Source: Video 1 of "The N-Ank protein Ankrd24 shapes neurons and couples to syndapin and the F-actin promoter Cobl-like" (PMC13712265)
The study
The authors examine the protein Ankrd24, asking with purified proteins, artificial membranes and cultured cells whether it interacts with membranes, which partners it has, and what it does in developing neurons.

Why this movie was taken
It is part of the test-tube experiments on membranes. There are no cells. Liposomes (large and giant unilamellar vesicles made from Folch lipids) were incubated with a purified, recombinant N-terminal piece of mouse Ankrd24 (amino acids 1-285, containing a predicted N-terminal helix and the ankyrin repeats) fused to GFP. Green is the GFP-tagged protein; no separate lipid label is shown. It is a single panel. Each frame is a maximum intensity projection of a 3D spinning disc stack. The caption states 8 frames, one every 10 s; the printed clock runs from 0:00:00 to about 0:00:54 in the frames supplied, so the exact spacing is unsure. Scale bar 2 µm.

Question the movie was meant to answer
Where is the GFP-tagged protein relative to the liposomes, and do its distribution or the liposomes change over about a minute?

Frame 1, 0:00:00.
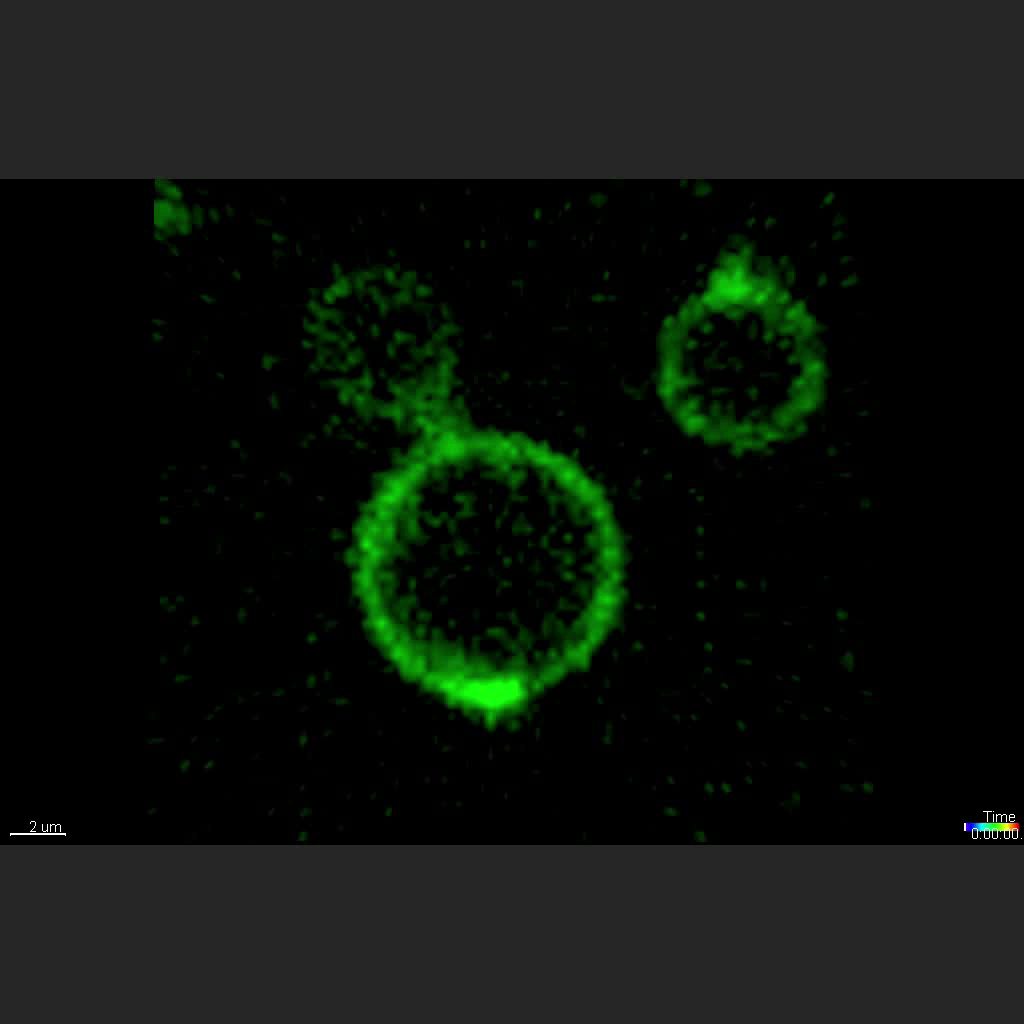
This is a reconstituted membrane with only two ingredients: liposomes of Folch lipids, a brain extract rich in negatively charged phospholipids, and the GFP-tagged N-terminal piece of Ankrd24. Ankyrin repeats usually bind other proteins, but in the related N-Ank proteins an N-terminal amphipathic helix can insert into one leaflet while the ankyrin repeats also contact lipid, and this can curve the membrane. With no other proteins present, any enrichment of this piece on liposomes points to membrane association without a protein partner, and the movie can show whether the protein then redistributes or the membrane reshapes.

Binding is already established: Ankrd24 1-285 outlines a vesicle about 9 µm across and a smaller neighbour, with little signal in the surrounding solution. Sparse signal inside the rings could be protein on the upper and lower surfaces, since the stack is projected, or noise. Coverage is uneven, with dense patches at one pole of each of these two vesicles; these could be protein clusters, folded membrane or small attached liposomes, which cannot be separated without a lipid label. A third, faintly decorated vesicle meets the large one through a GFP-positive junction, perhaps a contact or a membrane neck. A single frame cannot show whether it is forming or stable.

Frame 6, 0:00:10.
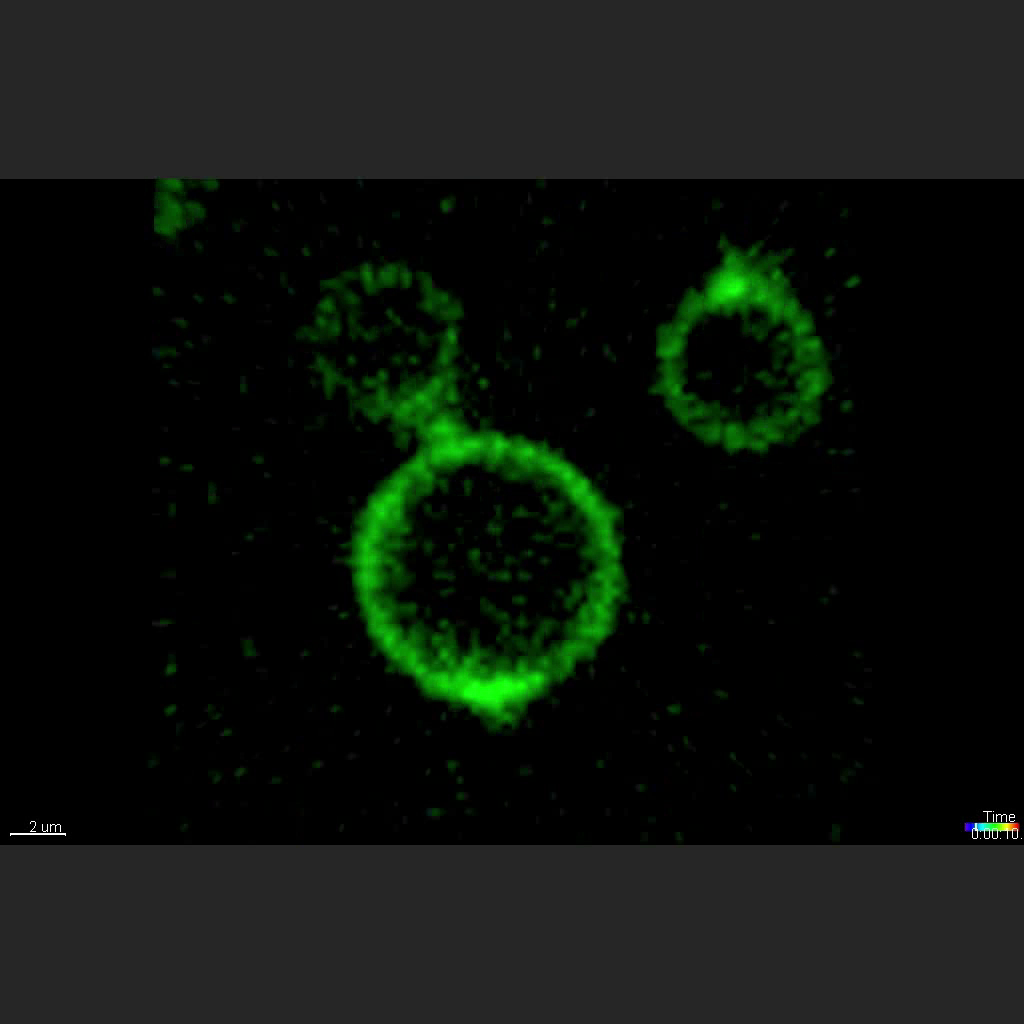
The membrane-bound Ankrd24 1-285 stays on the liposomes over these ten seconds, and the large vesicle and its separate smaller neighbour keep their size and round shape, so binding is not causing rapid collapse or tubulation at this resolution. The dense patches also persist at the same poles, although the large vesicle's patch looks somewhat less intense and more spread out. Lipid-bound proteins that diffuse freely typically spread over micrometres in this time, so the patches are probably held in place by protein clustering or by extra local membrane.

The clearest difference is at the junction, where GFP signal is now stronger and forms a short bridge between the large vesicle and the faint one, whose rim is also better defined. Ankrd24 1-285 may be accumulating there, or the faint vesicle may have shifted so that two decorated membranes overlap in projection. One noisy interval cannot separate these, and nothing yet shows fusion or a continuous membrane neck.

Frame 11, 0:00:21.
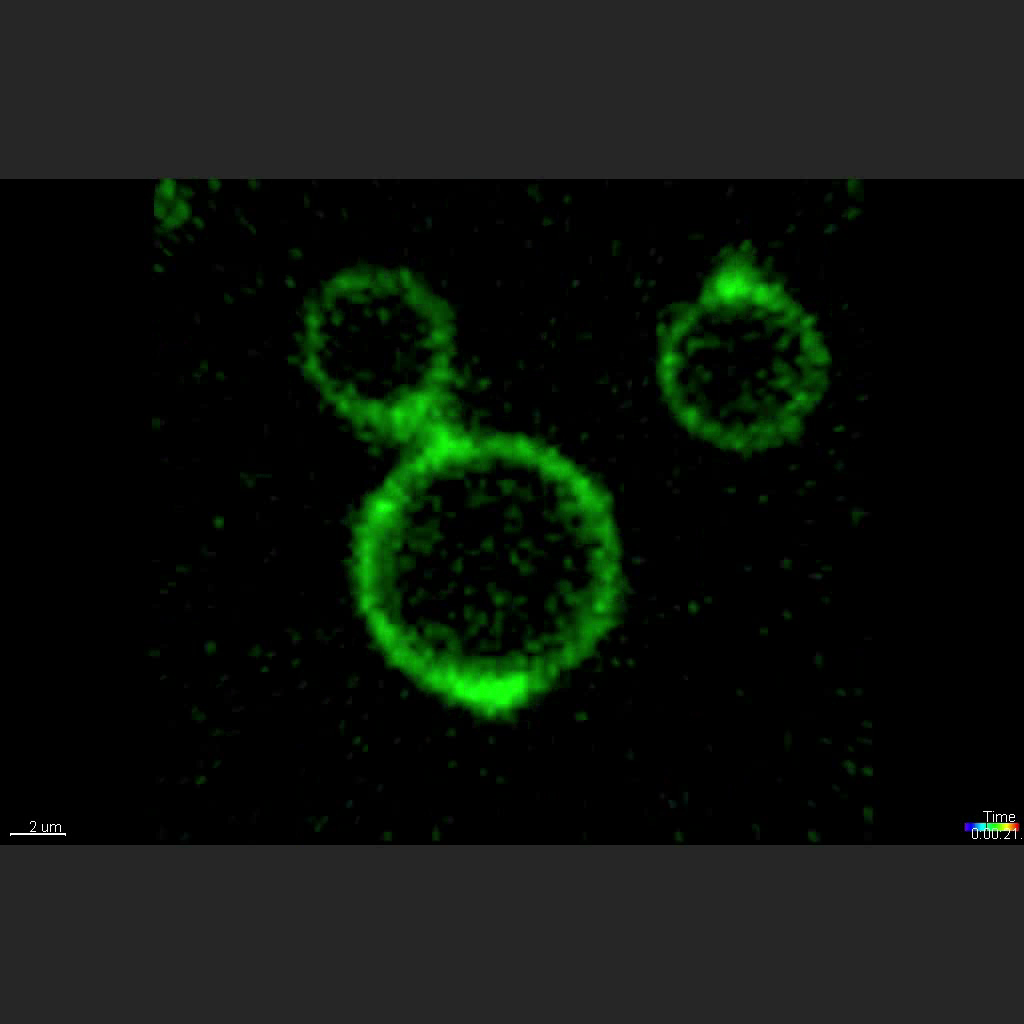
The third vesicle is now clearly coated with Ankrd24 1-285: its broken rim has become a nearly continuous ring about 5 µm across, still joined to the large vesicle. Its rim signal rises by roughly half in ten seconds while the large and separate vesicles stay about the same, so the change belongs to this vesicle. Further protein binding would explain it. So would a vesicle that settles into the imaged depth or jiggles less during each stack, and the signal alone cannot decide.

The junction gains signal in step, also by about half, and its GFP-positive zone now extends along the third vesicle's facing side. It has persisted while that vesicle shifted slightly, which favours a real attachment over chance overlap, perhaps a tether made by protein on both membranes or a lipid connection left from liposome formation. Both vesicles remain round and similar in size with a membrane boundary between them, so they have not merged.

The polar patches on the large vesicle and the separate one stay in place. The large vesicle's patch is bright again, so its dimming at 10 s was probably flicker, but it is no narrower than before.

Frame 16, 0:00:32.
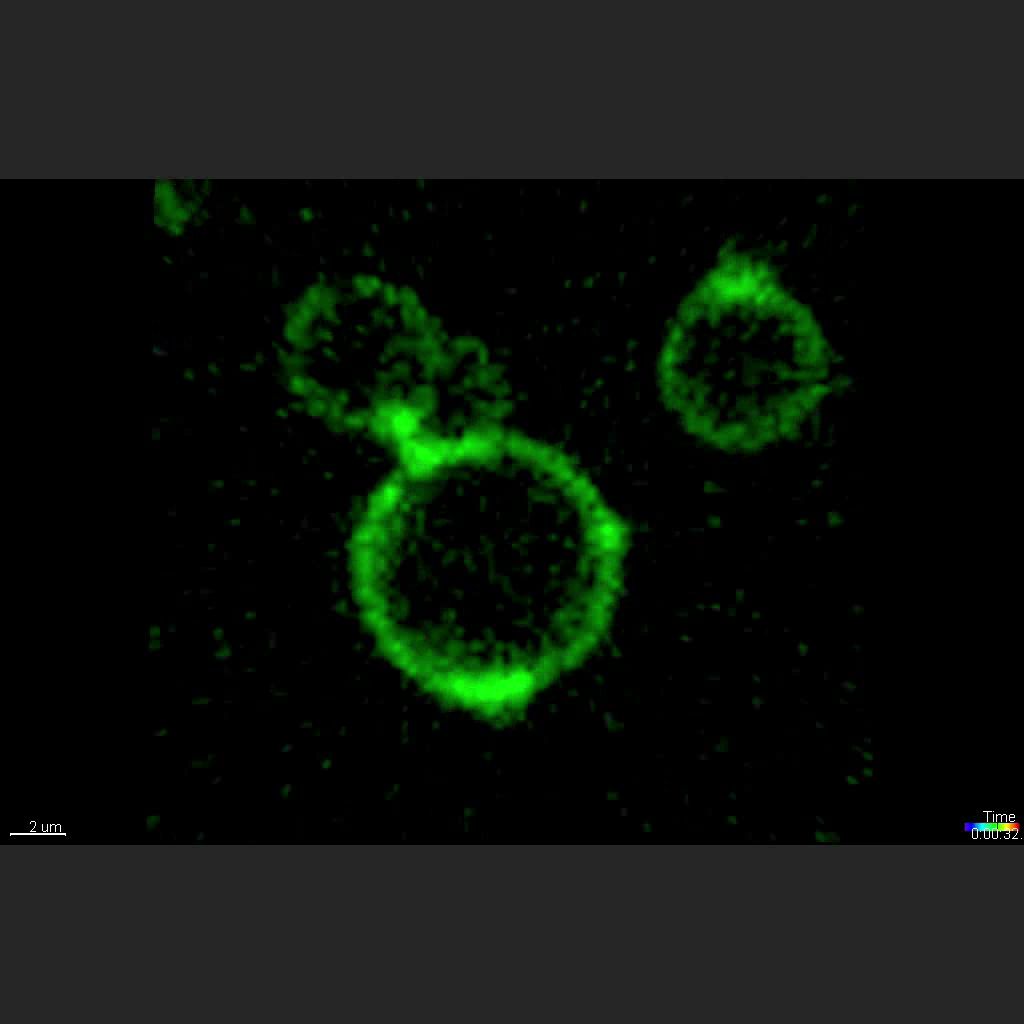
The third vesicle swings around the large one: its centre moves about 0.7 µm sideways along the large vesicle's flank while the distance between the two centres stays at 8.9 µm. The foot of the Ankrd24 1-285-rich junction slides about 0.9 µm the same way, yet the large vesicle's polar patch does not turn, so the attachment itself appears to move within a fluid membrane. Thermal motion on a mobile tether would explain this. The junction has condensed from a broad zone into two adjoining dense foci with about the same total signal, which fits protein or membrane already there gathering more than new protein arriving.

A faint, broken outline now fills the angle between these vesicles; its free edge is about 3 µm wide and its curve fits a circle about 4 µm across. Nothing coated was visible there or nearby at 21 s, so a liposome may have entered from above or below the imaged depth, perhaps pushing the third vesicle aside. It could also be a membrane lobe, or the third vesicle caught in a second position, since slices taken while it moved are merged in the projection. One frame cannot show budding.

The third vesicle's ring is slightly less even but keeps nearly all the signal it had gained by 21 s, so that gain was not a one-frame flicker. The large vesicle stays round and keeps its polar patch; a new bright spot on its flank needs to persist before it counts as a cluster.

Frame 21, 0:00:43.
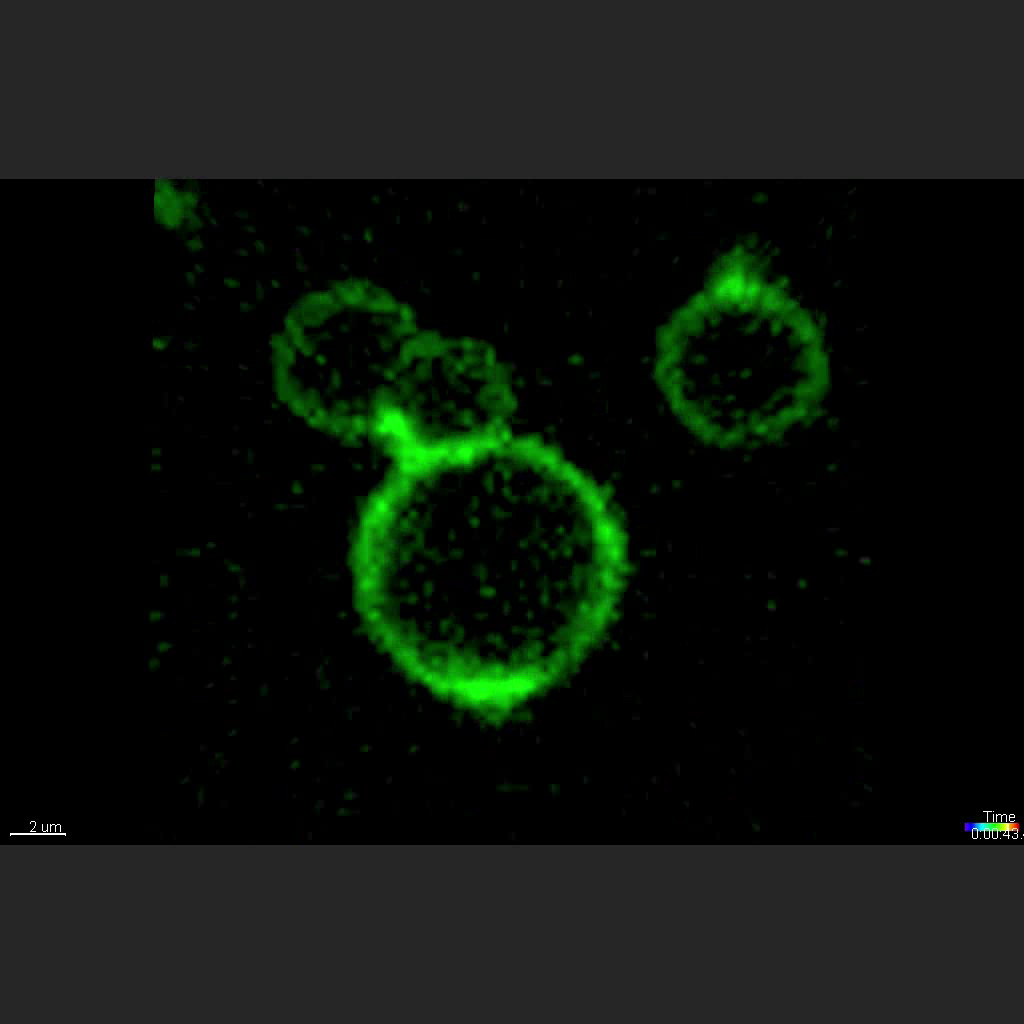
A fourth membrane compartment, coated with Ankrd24 1-285, now sits between the third vesicle and the large one: the faint outline from 32 s has become a clearer rim about 4 µm across. Seeing it alongside the third vesicle, which keeps its size of about 5 µm, weakens my earlier idea of one moving vesicle recorded in two positions.

Most likely a separate liposome drifted in or settled into a clearer position. Budding would need about 50 µm² of membrane, most of the third vesicle's whole surface, yet neither older vesicle visibly shrinks, although hidden spare membrane could supply some. The boundary between the two smaller compartments is incomplete, so connected lobes remain possible.

The third vesicle swings about another 0.5 µm around the large one without moving away from it, and its protein-rich junction persists as a continuous oblique band, consistent with a flexible attachment. The polar patches stay put. The large vesicle's flank spot is still there, somewhat more drawn out along the membrane, so it has now lasted about ten seconds and could be a short-lived local enrichment of protein.

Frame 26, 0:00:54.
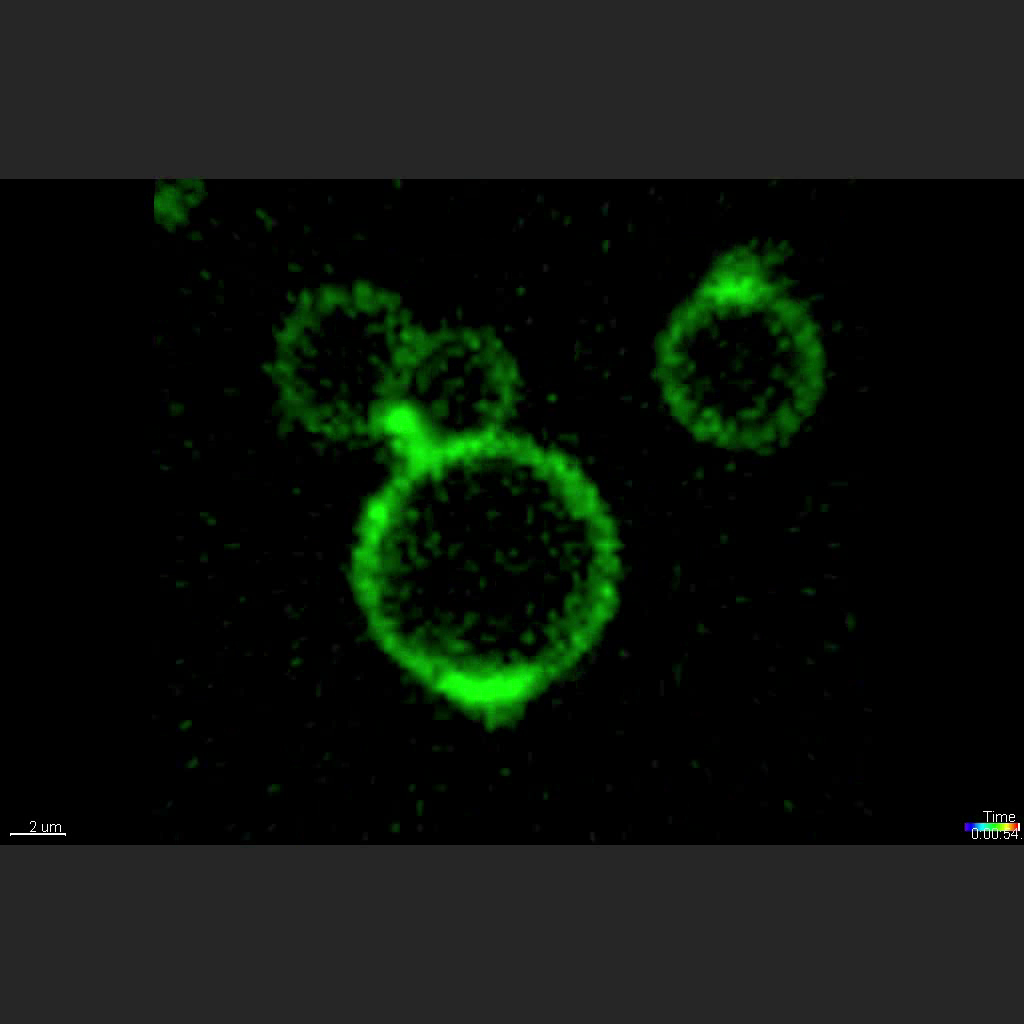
The fourth compartment stays at about 4 µm across and nestled against the large vesicle, so it is a real Ankrd24 1-285-coated membrane rather than motion blur. Its neighbours keep their sizes, which still favours a liposome that arrived or settled over budding, though connected lobes remain possible. The third vesicle has stopped swinging, perhaps because the three membranes are now packed together.

At the meeting point of these membranes, the protein-rich band ends in a compact knob on a short stalk, reaching roughly 2 µm from the large vesicle. The fourth compartment's broader contact with the large vesicle is about 1.4 times as bright as the bare rim, roughly what two coated membranes side by side would give, so contact alone does not account for the much brighter knob. Clustered protein or small folded membrane at the junction is more likely, and a lipid neck cannot be excluded. Full-length ANKRD24 self-associates mainly through coiled coils (PMC8859912) that this N-terminal piece lacks, which makes clustering by that route unlikely.

The third vesicle's rim looks more broken but still carries about one and a half times its starting signal. The large vesicle's flank spot has faded, so that enrichment was transient, while both polar patches persist. Over 54 s the protein stays membrane-bound and unevenly distributed, with liposomes shifting but no clear fusion or tubulation.

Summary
Purified Ankrd24 1-285 coats Folch liposomes with no other protein present, probably through its N-terminal helix and ankyrin repeats contacting negatively charged lipids. Binding precedes the movie: at 0 s the protein outlines a vesicle about 9 µm across, a separate neighbour and a faint third vesicle joined to the large one, with little signal in solution. Dense polar patches on the large and separate vesicles last throughout.

The main change is at the junction. At 0 s it is a diffuse bridge; it is slightly stronger at 10 s, gains about half again by 21 s as the third vesicle brightens by a similar share, and condenses by 32 s into two dense foci with little change in total signal. At 43-54 s it is a compact bright band ending in a knob. Meanwhile, mostly between 10 and 43 s, the third vesicle swings about 1.3 µm sideways around the large one, staying attached and at the same distance, then stops. A fourth coated compartment appears faintly at 32 s and is about 4 µm across at 43-54 s. It more likely arrived or settled there than budded, though connected lobes remain possible. The older vesicles stay round and similar in size.

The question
The movie answers this partly. Every frame clearly shows GFP-Ankrd24 1-285 on liposome surfaces, unevenly, with dense patches and a protein-rich junction. Distribution does change: signal rises at the junction and on the third vesicle between 10 and 21 s, then the junction becomes more compact, best seen by comparing 0, 21, 32 and 54 s. A spot on the large vesicle's flank lasts from 32 to 43 s and fades. The vesicle arrangement also changes, through swinging of the third vesicle and, from 32 s, appearance of the fourth compartment. Whether the protein reshapes membrane is not settled. No fusion or clear tubulation is visible, and without a lipid label, a GFP-only control or a protein-free liposome control, protein binding or clustering, extra membrane and passive movement of liposomes, including in and out of the imaged depth, cannot be separated.

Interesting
First, Ankrd24 1-285 concentrates at one junction, whereas the fourth compartment's broader contact is only about 1.4 times as bright as bare rim, roughly what two coated membranes side by side would give. The protein may favour a highly curved neck, or link membranes. Full-length ANKRD24 self-associates mainly through coiled coils (PMC8859912) missing from this piece, so tethering that way is less likely. I am fairly sure of the enrichment, unsure of its cause. A lipid dye, photobleaching (FRAP) at the junction and helix mutants would test this.

Second, both polar patches persist and project slightly beyond the rim, with a fuzzy cap on the separate vesicle. Fixed protein clusters, folded membrane or fine tubules below resolution could explain them. Persistence is clear, structure unknown. Electron microscopy and GFP-to-lipid ratios would help.

Third, all three smaller compartments have rims only about half as bright as the large vesicle, so smaller size does not mean denser coating here. At micrometre radii curvature should matter little; lipid composition, motion, limited protein access or the taller stretch of wall in focus on a larger sphere are likelier. My confidence is low with so few vesicles. Measuring GFP-to-lipid ratios across many vesicles of different sizes would test it.

